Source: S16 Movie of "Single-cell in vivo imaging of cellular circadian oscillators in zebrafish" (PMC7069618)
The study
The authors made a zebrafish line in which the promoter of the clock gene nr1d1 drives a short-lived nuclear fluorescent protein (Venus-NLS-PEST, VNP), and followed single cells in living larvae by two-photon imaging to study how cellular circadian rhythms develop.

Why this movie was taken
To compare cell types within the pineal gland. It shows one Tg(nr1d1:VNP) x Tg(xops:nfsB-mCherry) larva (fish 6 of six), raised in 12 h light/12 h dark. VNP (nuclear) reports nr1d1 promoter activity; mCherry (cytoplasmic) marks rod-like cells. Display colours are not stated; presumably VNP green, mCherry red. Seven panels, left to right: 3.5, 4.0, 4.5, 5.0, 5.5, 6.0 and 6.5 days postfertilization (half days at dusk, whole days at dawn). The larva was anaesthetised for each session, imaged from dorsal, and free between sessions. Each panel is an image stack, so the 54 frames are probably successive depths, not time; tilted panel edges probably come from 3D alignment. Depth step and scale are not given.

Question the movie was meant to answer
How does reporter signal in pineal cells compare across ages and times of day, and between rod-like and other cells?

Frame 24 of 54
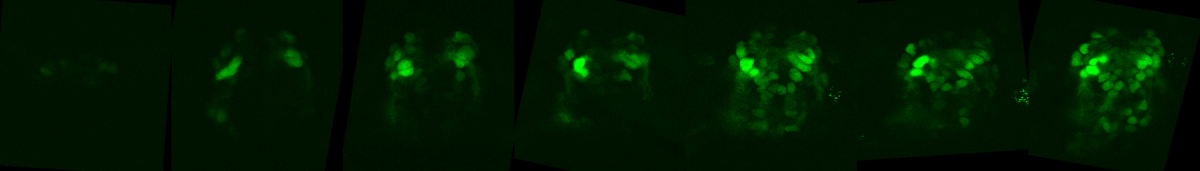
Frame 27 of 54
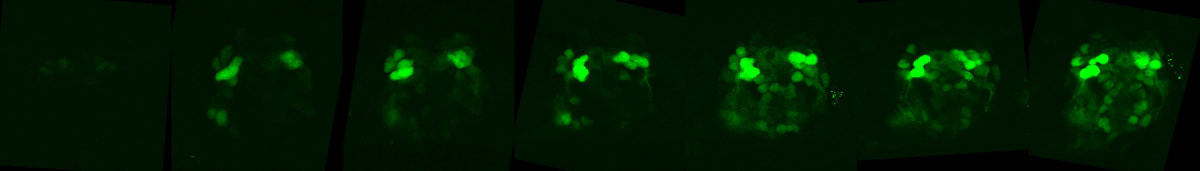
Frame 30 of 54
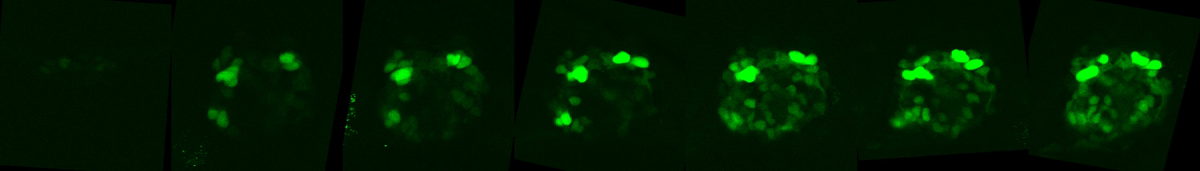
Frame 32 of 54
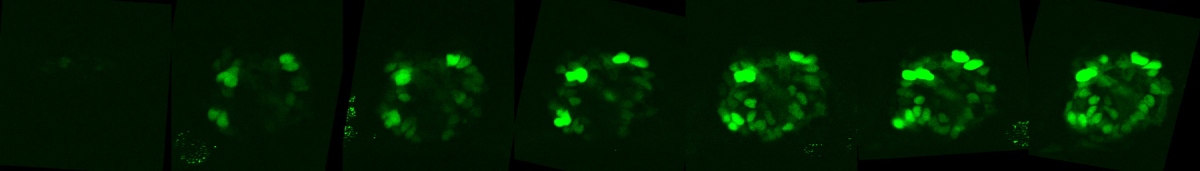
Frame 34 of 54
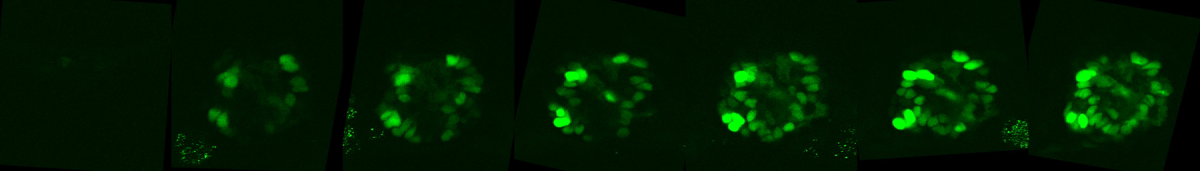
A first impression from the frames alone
Strong and moderate cells change in opposite directions across the night from 4.5 to 5.0 days. Seen: from 4.5 (dusk) to 5.0 days (dawn), the flank patches and the central nucleus become brighter and larger, while moderate ring nuclei become sparser; the ring then fills at 5.5. Because both behaviours occur in one volume, a global change in laser power, clarity or expression cannot explain them. Known: VNP turns over quickly, so brightness follows recent nr1d1 promoter activity with a lag. Inference: the strong cells either mature on top of a weak rhythm, run at a different phase, or have non-clock drive of nr1d1. Saturation from 5.0 days hides any later dip.

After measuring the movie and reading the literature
Brightest pineal cells brighten overnight; dimmer cells stall
In this young zebrafish, 16 of 17 of the brightest pineal cells grew brighter overnight between days 4.5 and 5 while the dimmer cells on average stood still, a pattern the paper already plots as a developmental rise in rod-like cells on top of a daily rhythm.

The pineal gland of a zebrafish larva holds photoreceptor-like cells that carry their own clocks. A short-lived nuclear reporter shows recent activity of the clock gene nr1d1. The first reader noticed that overnight, from 4.5 to 5.0 days, the brightest cells brightened while the moderate ring thinned.

First, what went against the claim. In this larva the moderate cells did not fall as a group: 30 of 66 fell, and the median ratio was 1.04 (p=0.85). Fewer nuclei were detectable, 69 against 87, which is the visible thinning, but tracked cells on average stalled. And a dip of strong cells at 6.0 days cannot be tested, since nearly all are at the display ceiling.

The other half holds. Sixteen of 17 strong cells rose overnight, including 10 of 11 that were still well below ceiling at 4.5 days. The groups differ, though modestly (p=0.024). In three further light-dark larvae strong cells rose in 14 of 18, 14 of 19 and 18 of 18, and there the moderate cells did fall: 45 of 74, 63 of 75 and about 50 of 77. So the opposite movement is clearer in the other larvae than in this one.

The best account is a developmental climb in a bright subset on top of a shared rhythm. In one larva raised in constant darkness the strong cells still climbed and the moderate cells showed no dawn fall; the paper's four dark larvae show the same rise without oscillation. A different phase is unlikely: in the two-hourly movie of another larva, 7 bright and 20 other nuclei peaked together near ZT11-12, with none of 27 outside ZT5-19. I did not confirm that bright cells have a weaker rhythm; my small sample gave 0.38 against 0.32 relative amplitude, while the paper reports lower amplitude in its bright cluster.

The paper already contains this result. It describes cells with rapidly rising baselines and cells with stronger oscillation, and plots rod-like against non-rod-like cells from this set of six larvae: the rod-like mean rises to 5.0 days while the non-rod-like mean dips slightly. The review letters raise both remaining limits, saturation and two samples a day.

Seen: the rise, the stall, and their recurrence. Untested: which bright cells here are rod-like, since the decoded movie has no usable red signal, and what drives the climb. Photoreceptor-factor sites in the promoter are only a lead. One larva (S5) hints at a brief dawn-high phase; the other three light-dark larvae speak against it. Nothing new remains beyond a per-fish count.

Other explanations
Saturation: explains most flatness after 5.0 d (contributing, 0.9) but as sole cause 0.05, because 10 of 11 strong cells below 180 at 4.5 d rose.
Different phase in strong cells: 0.04. For: in S5 only, strong cells slip at the 4.5-d dusk (33% up) and rise at dawn (18/18) while moderate cells do the reverse. Against: 0 of 27 S17 nuclei out of phase and bright cells peak with the rest; the paper finds no phase difference between clusters.
Weak rhythm in strong cells: Fig 4h reports lower relative amplitude in the bright cluster. My S17 measurement goes the other way, 0.38 bright against 0.32 rest, with few cells and different peak-picking; so 'weak rhythm' is not independently confirmed.
Non-clock drive: plausible cause of the rise; promoter has Crx/Otx5 sites and the rise persists in one dark larva. Not tested here.
Tilt, pigment or optical clarity: 0.05 as sole cause; moderate change varies by depth (ratio 1.14 shallow, 0.76 deepest), so it may add to the picture in the main fish.
Mismatched cells: affine registration leaves errors, likely to blur the moderate result; cannot be removed without raw data.

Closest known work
PMC7069618, opened: the source itself, same fish set, same contrast in Fig 3f. Left over: only a per-fish count for the 4.5 to 5.0 d night, which is no new biology. PMC4009245, opened by keyword: review of pineal clock development; no single-cell split in the passages seen. PMC6868821, abstract only: in mouse organs transcription level and rhythmic amplitude correlate positively across genes; a different question. Westermark 2016, cited by the authors for low relative amplitude at high mean, was not found and not read. Correction PMC8366988 not available.

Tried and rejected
Nearest-neighbour blob matching paired only 37 of 87 nuclei at 4.5 to 5.0 d (shifted control 13) and suggested the faintest third rose in 83%, the opposite of the reader's claim; faint cells that faded were lost, so it was replaced. Binning the main fish by 4.5-d brightness also gave no fall in the dimmer bins (12/29 and 11/23 down), which agrees with the main result and speaks against the claimed fall. Red-channel rod readout: no signal. S17 was first set aside as too small, then measured on 27 nuclei. A first script failed on syntax.

